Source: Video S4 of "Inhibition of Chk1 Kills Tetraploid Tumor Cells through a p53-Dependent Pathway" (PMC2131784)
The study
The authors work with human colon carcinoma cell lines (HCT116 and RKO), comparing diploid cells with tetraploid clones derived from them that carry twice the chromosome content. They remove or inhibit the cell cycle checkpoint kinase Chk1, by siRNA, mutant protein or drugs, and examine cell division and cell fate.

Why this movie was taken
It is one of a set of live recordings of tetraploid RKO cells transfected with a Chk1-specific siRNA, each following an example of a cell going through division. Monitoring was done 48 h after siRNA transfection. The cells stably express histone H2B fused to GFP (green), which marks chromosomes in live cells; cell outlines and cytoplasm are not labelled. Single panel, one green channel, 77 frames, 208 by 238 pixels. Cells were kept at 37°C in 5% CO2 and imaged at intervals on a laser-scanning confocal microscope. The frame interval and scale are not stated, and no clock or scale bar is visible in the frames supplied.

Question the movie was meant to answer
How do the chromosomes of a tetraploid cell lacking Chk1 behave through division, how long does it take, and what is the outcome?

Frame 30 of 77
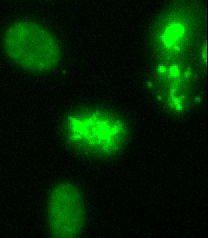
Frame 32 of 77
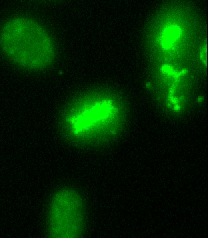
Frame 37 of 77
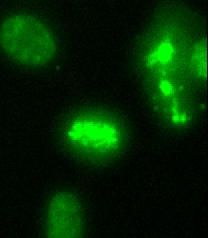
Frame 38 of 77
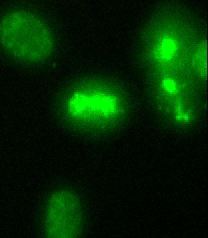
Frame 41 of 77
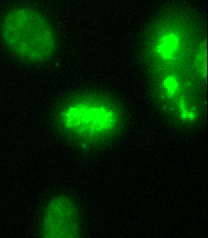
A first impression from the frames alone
Fast alignment, a metaphase about 40 frames long, and anaphase only after off-plate specks are no longer clear. Frames: most chromosomes go from rim clumps (21-22) to a tight bar by 24, but two sets stand apart only by 64. Off-plate specks appear at 24 and 27, then faintly at 32, and recur below the plate at 41, 44, 46 and 47. Tight bars at 24, 32-35, 44 and 50 do not lead to anaphase. The bar at 62, with at most one faint speck, does so within two frames. Known: one unattached kinetochore can hold the spindle checkpoint on. Inference: bulk congression is not limiting, and one or a few pole-side chromosomes may set the delay. If knockdown worked, some checkpoint activity survives Chk1 loss. Specks could instead be fragments or debris, and may leave focus rather than congress.

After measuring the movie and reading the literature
Stray chromatin specks during a three-hour metaphase
In one Chk1-siRNA-treated cell with doubled chromosomes, most chromosomes line up within minutes and the cell then waits about three hours, with small bits of chromatin repeatedly visible off the plate; the movie cannot show whether those bits cause the wait or are truly gone when it ends.

Most of this tetraploid cell's chromosomes align quickly. Clumps at 21-23 become a bar at 24, yet the two sets part only at 63-64. Matching frames by eye to the timed panels of Fig. 2B row I gives 5 min per frame, so metaphase lasts about 195 min. Two normally dividing cells in Video S3 take about 60-70 min from condensation to anaphase.

What could not be tested comes first. Nothing filmed reports kinetochores, Mad2 or Chk1, so cause is untested. The claimed order, specks gone and then anaphase, rests on one anaphase. From 52 the plate tilts, and at 55 and 57 it is a face-on ring, so a polar chromosome could be hidden over it. Frame 62, the only bar before anaphase, does favour the first reader: an in-focus synthetic speck is recovered there in 93-100% of trials, and only a weak 6.6 sd candidate is present. But 11 of 26 edge-on frames also lack a clear speck, including 36-37 and 42-43, at similar sensitivity and without anaphase. One such frame cannot establish the order.

The specks themselves are real in this cell. They appear at 8 sd or more in 15 of 26 edge-on frames, against 1/12 and 0/10 in the S3 cells, 0/14 in S8 and 0/26 beyond the ends of the same plate. Each holds roughly 0.2-0.8% of plate fluorescence, which suits a chromosome or a fragment.

Other movies do not repeat the pattern (0 of 4 testable). In S5, clumps flank the plate until 1-2 frames before anaphase. In S6, stray chromosomes are visible to about frame 34 and masses are apart by 37. S8 keeps a plate for about 18 frames without clear specks.

The best reading, at about 45%, is a checkpoint-type delay helped by poorly congressed chromosomes in a cell with residual checkpoint activity. Shared causes, such as premature entry, are close behind. Cohesion fatigue cannot explain the specks at 24.

The source paper presents this cell as its delayed-mitosis example and plots mitosis length. It shows a misaligned chromosome and frequent checkpoint-positive metaphases in untreated tetraploid HCT116 cells, and an intact checkpoint there. It claims complete abolition after Chk1 loss while counting under 30% residual staining. The specks go unmentioned. Stray chromosomes holding Mad2 and delaying anaphase were measured in PMC9066052. What remains new is a small descriptive detail in one cell.

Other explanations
1. Specks and delay share a cause and specks are not limiting (about 35%): premature entry with under-replicated DNA, or weak attachments on a full plate. FOR: Fig. 2E,F reports premature mitosis in Chk1-depleted tetraploids; S8 has a long plate without clear specks; speckless side-on frames without anaphase in this cell. AGAINST: no damage, replication or attachment marker was filmed.
2. Cohesion fatigue (about 10%): the delay produces the later specks. FOR: specks on both sides at 48-50 with a thread at 50; PMC3149067 reports scattering 164 +/- 50 min after envelope breakdown in HeLa with a CENP-E inhibitor. AGAINST: specks are strongest at 24, at the start; the division is bipolar, whereas PMC3149067 calls scattering effectively terminal.
3. Acentric fragments or debris (about 10%): size is compatible. AGAINST debris: specks sit inside the cell's fluorescent halo on the pole sides, 0/26 in end sectors. Fragments cannot be excluded without a centromere label.
Separately, single-plane imaging and plate tilt at 52-61 are the leading reason the specks' final loss cannot be accepted.

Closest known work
Nearest: PMC9066052 (passages opened): misaligned polar chromosomes carry Mad2 and mitosis is longer (median 66 versus 27 min from envelope breakdown to anaphase), and cells can eventually proceed without congression. Same logic, measured in 4D; differs in using RPE-1 and a CENP-E inhibitor rather than tetraploid Chk1-siRNA cells. Left as new: only the description of specks in this one Chk1-siRNA tetraploid cell.
PMC2131784 (source, passages opened): same cell and delay; specks not analysed. PMC13405366 (review, passages opened): Chk1 depletion increases misalignment; loss of the Chk1-linked beta-tubulin T285 phosphorylation gives misalignment and checkpoint-dependent delayed anaphase; not tetraploid. It cites Zachos 2007 and Tang 2006, not opened. PMC3149067 (passages opened): chromosomes scatter from the plate after long metaphase; here specks come first. PMC6359495 (search abstract only): delayed alignment after Kid depletion.

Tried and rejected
Strict order of speck loss then anaphase: not testable (n = 1 anaphase; plate tilted at 52-61), although frame 62 itself is speck-poor at good sensitivity. General rule: not supported in S5, S6 or S8. Poor sensitivity as the reason for speckless side-on frames: largely rejected by synthetic specks (99% recovery at 800 counts); the synthetic specks are in focus and clear of the plate, so out-of-plane specks remain untested. Repeated frames and stage jumps: none of consequence. The first tracker lost the cell at 38-40 and from 55, so its values there are not used. S8 tracking failed after 46. S1 was too noisy to serve as a control.

